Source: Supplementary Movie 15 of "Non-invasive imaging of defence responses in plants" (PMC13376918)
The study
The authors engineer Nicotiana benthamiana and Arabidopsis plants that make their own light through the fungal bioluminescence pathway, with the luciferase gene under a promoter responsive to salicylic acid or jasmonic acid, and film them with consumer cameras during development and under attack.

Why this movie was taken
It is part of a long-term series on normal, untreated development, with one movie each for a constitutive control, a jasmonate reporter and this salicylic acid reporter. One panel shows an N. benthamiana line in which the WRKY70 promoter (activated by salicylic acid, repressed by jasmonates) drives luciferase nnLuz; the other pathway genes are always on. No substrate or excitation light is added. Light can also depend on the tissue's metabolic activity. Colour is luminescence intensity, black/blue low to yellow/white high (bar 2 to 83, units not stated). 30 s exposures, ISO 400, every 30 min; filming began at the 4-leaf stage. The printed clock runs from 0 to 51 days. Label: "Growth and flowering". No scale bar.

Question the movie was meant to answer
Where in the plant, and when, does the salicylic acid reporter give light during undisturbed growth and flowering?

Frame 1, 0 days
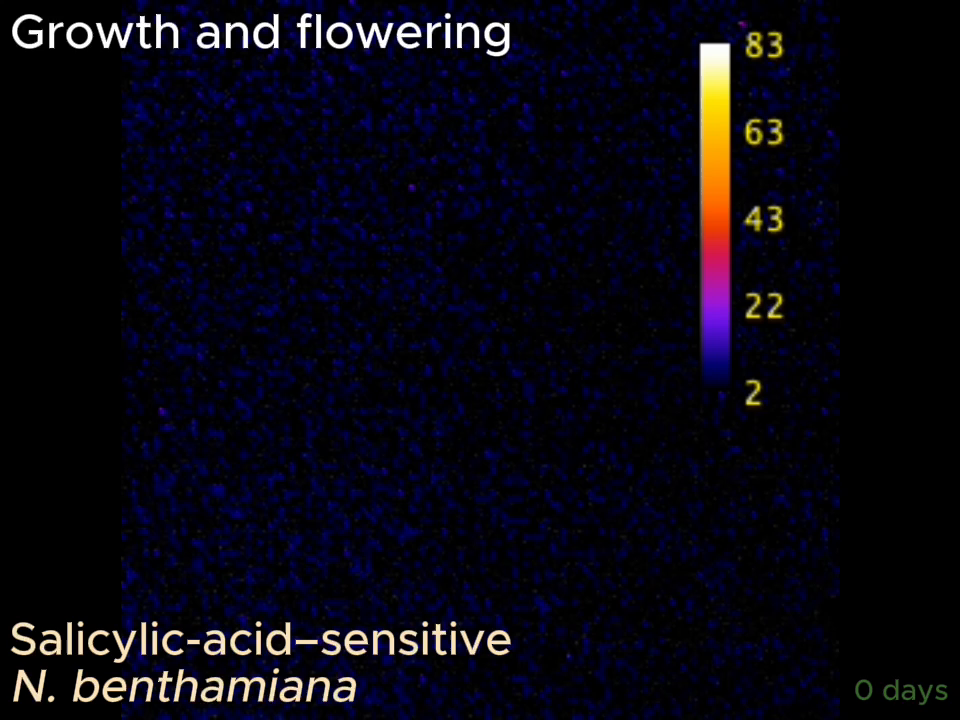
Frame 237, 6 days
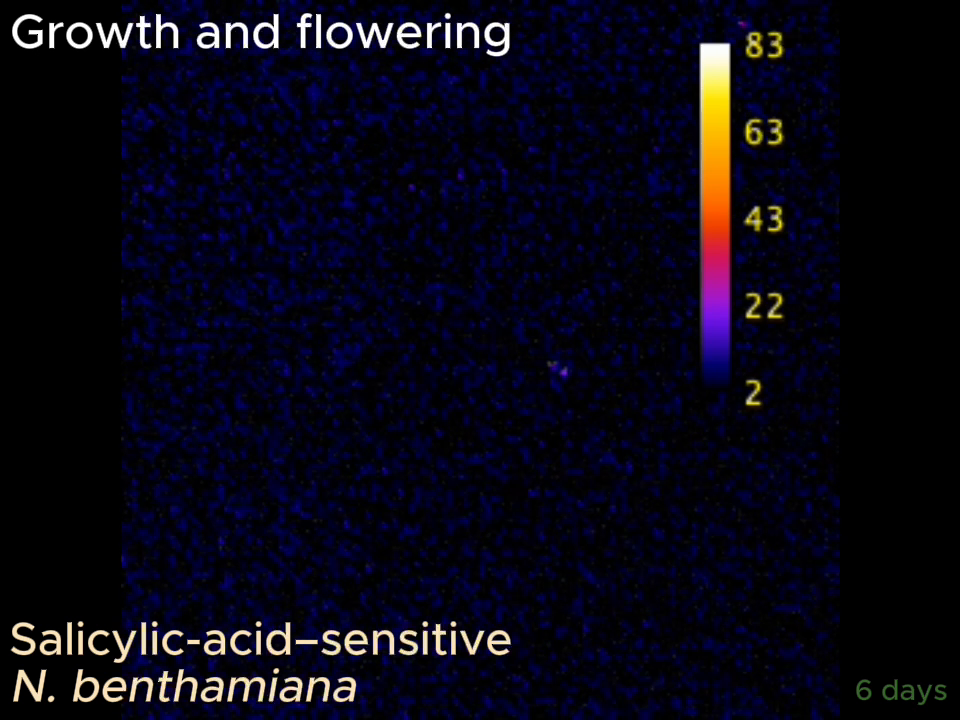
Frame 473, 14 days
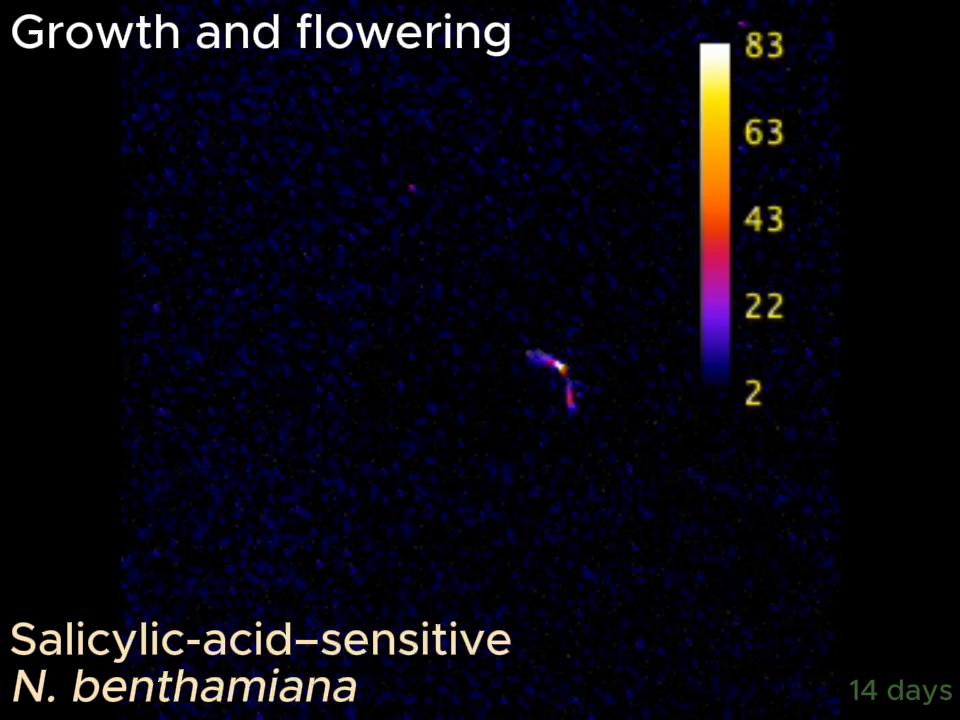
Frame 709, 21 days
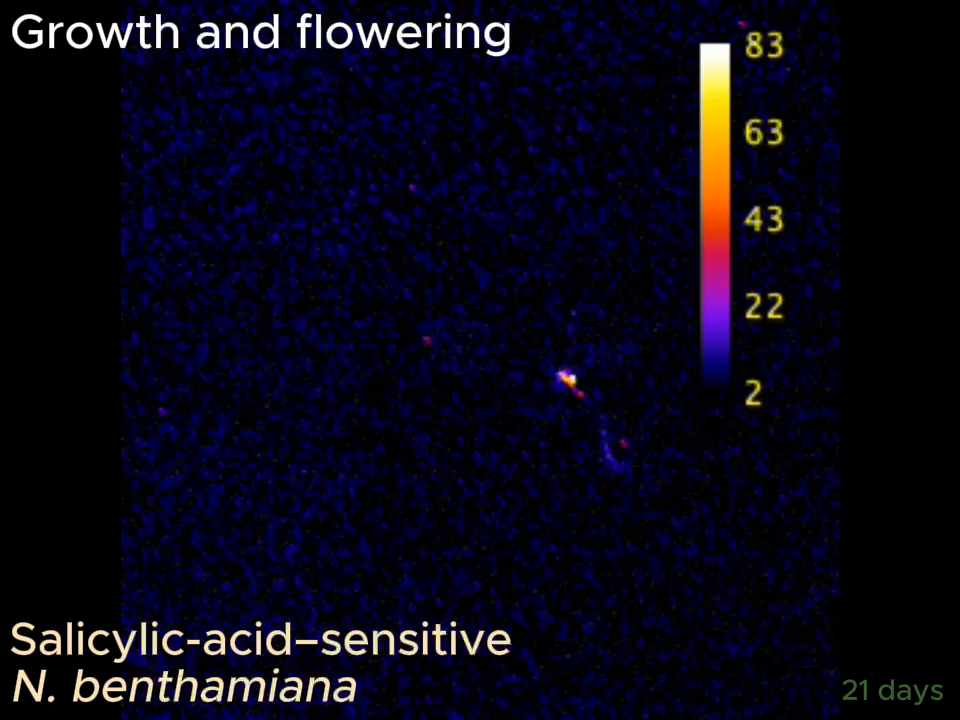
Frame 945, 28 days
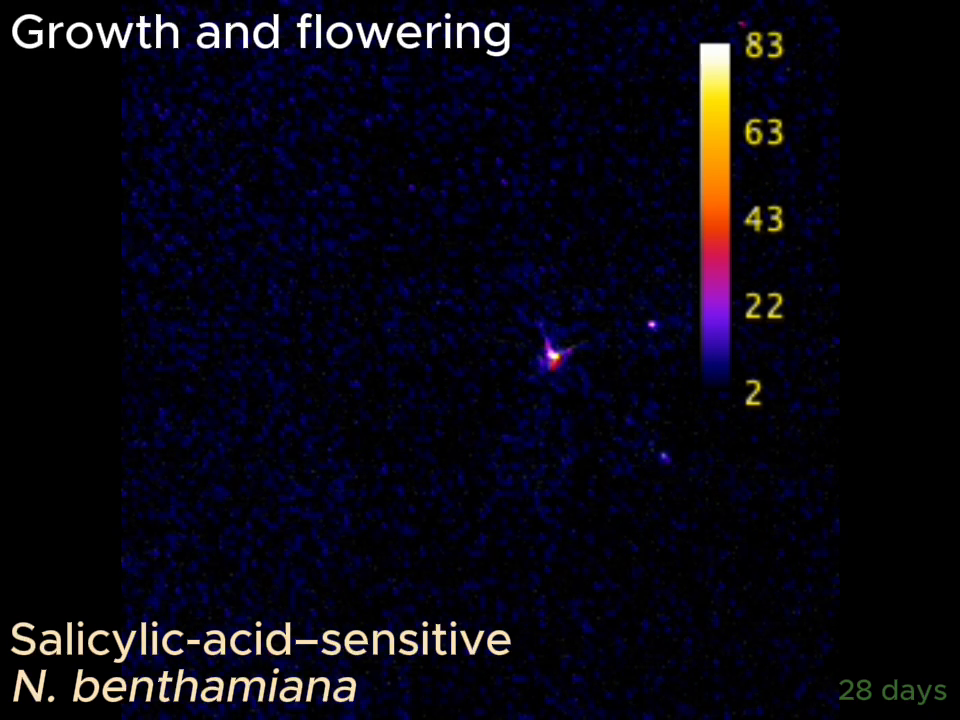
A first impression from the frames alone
Abrupt first switch-on in a plant that was otherwise dark for eleven days. Seen: only two faint points at 377, then a bent streak reaching the top of the scale at 430 that lengthens into two arms by 484. The notes report that the constitutive plant was already visible on day 6 and brightened only gradually here. Inference: luciferin was probably available, so nnLuz expression may have switched on, either as a developmental step such as juvenile-to-adult phase change or as a response to an unseen disturbance. Uncovering by a leaf remains possible.

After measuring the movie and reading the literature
Defence-reporter plant's shoot tip brightens within one day
In the single plant filmed with a salicylic-acid light reporter, the young shoot brightened roughly twentyfold in under a day after eleven days of faint, fading light, while two companion plants with other reporters showed no such step; what set it off is untested.

What caused this event could not be tested: there is one plant, no brightfield view, no handling log and no matched-apex control. What can be said is that the rise is real in 1 of 1 long-term salicylic acid reporter plants and absent at that time in both companion plants (one constitutive, one jasmonate reporter).

Summed light from the young shoot went from a median of about 250 just beforehand, or 517 over frames 200-357, to about 11,600 afterwards, and remained near 10,000 to frame 760; a clean off-plant patch measured zero. Most of it happened between frames 385 and 409, inside clock day 11, doubling about every 3.3 hours, smoothly over successive frames.

The first reader's headline needs correcting. The plant was not dark and this was not its first light. Two specks were visible from frame 5, often near the top of the scale in the first week, and faded to a minimum at 361-385. Frame 377 was the trough of a decline. The new streak covers those specks and bridges them, and a neighbouring arm lights within a few frames. The arms then elongate and dim around a lasting bright centre, most simply the apex (inference).

The companions share the clock. Across the event the constitutive plant shows a daily swing under twofold, and the jasmonate reporter, though faint, does not step. A shared exposure, chamber or substrate change is therefore unlikely; a change in this apex alone is untested.

I lean weakly to an induced episode. Whitefly feeding raises this reporter locally within hours, and the same plant later brightens abruptly in veins of most leaves near frame 1429. Several results go against it. No trigger is visible. Whitefly responses were fading round spots, whereas this filled organs and lasted. Another later jump, near 1273, coincides with a larger rise in the constitutive plant, so it does not count. A developmental onset is almost as likely: age-linked salicylic acid signalling is known in Arabidopsis leaves, over weeks. Uncovering by a leaf is less likely because the specks stay in place, but light does spread from the middle outward over some 8-12 frames, and the object is tiny.

The passages read in the paper do not report the event; its one figure of this experiment, Supplementary Fig. 21, begins at day 26. That figure states two biological replicates. Filming of the second would be decisive: onset at the same leaf number would favour development, scattered onset a chance stress. The phase-change reading remains unproven.

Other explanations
Developmental onset (leaf stage or juvenile-to-adult step), 33%: FOR, confined to the youngest tissue, level holds from 409 to 760, and age-linked SA signalling exists in Arabidopsis leaves. AGAINST, earlier glow and fade, a 3.3-h doubling is fast for phase change, leaf number cannot be read; 1 of 1 plant. Nothing here supports phase change specifically.
Uncovering or reorientation, 17%: FOR, fading at 361-385 could be shading, the arm swings between 409 and 425, and onset spreads from the middle outward over about 8-12 frames. AGAINST, the old specks stay visible in place and both parts brighten smoothly with no edge seen crossing. Not excluded.
Substrate or metabolic change in this apex only, 6%: a shared change is disfavoured by the 35S plant, a private one is untested.
Imaging artefact, 2%: bar, clean background patch and companion movies do not step.

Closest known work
PMC13376918 (source; opened in passages): same plant and reporter; reports vein light and whitefly-induced spots. Left as new: the timing and size of the early shoot rise.
PMC10069772 (nearest independent paper, opened in passages): Arabidopsis PAD4 and SA marker genes rise from juvenile to adult leaves through miR156-SPL10, also on sterile plates. Same: age-linked SA-pathway expression. Differs: fully expanded leaves of 4-7-week plants, no apex imaging or one-day onset. Left as new: only one plant's rapid reporter rise, cause unknown.
PMC7460820 (abstract only): immune transcriptional signatures in the Arabidopsis shoot meristem.
PMC7164954 (abstract only): earlier autoluminescent gene-expression and hormone reporters.
PMC13507895 (abstract only): PR1-RUBY reporter induced by flg22 and SA.
No hit described a spontaneous abrupt SA-reporter onset; searches covered titles and abstracts of open papers only.

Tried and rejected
A check returned no output and was redone. The 'control' patch of a check included label text and was replaced by a clean patch. Rejected: shared chamber or camera step, daily rhythm as full cause (35S 1.8x), clock gap (daily spacing about 32-36 frames), single-frame noise. Dropped on recheck: the 1265-1289 jump as support for reporter-specific episodes, because the 35S plant also rises then (a check plot). Wounding movie kinetics: only 18 qualifying pixels, some one-frame jumps, so nothing is claimed. Moving-edge test: no clear edge, but a middle-outward spread exists and the object is tiny. Not run: matched-apex ratio to 35S.

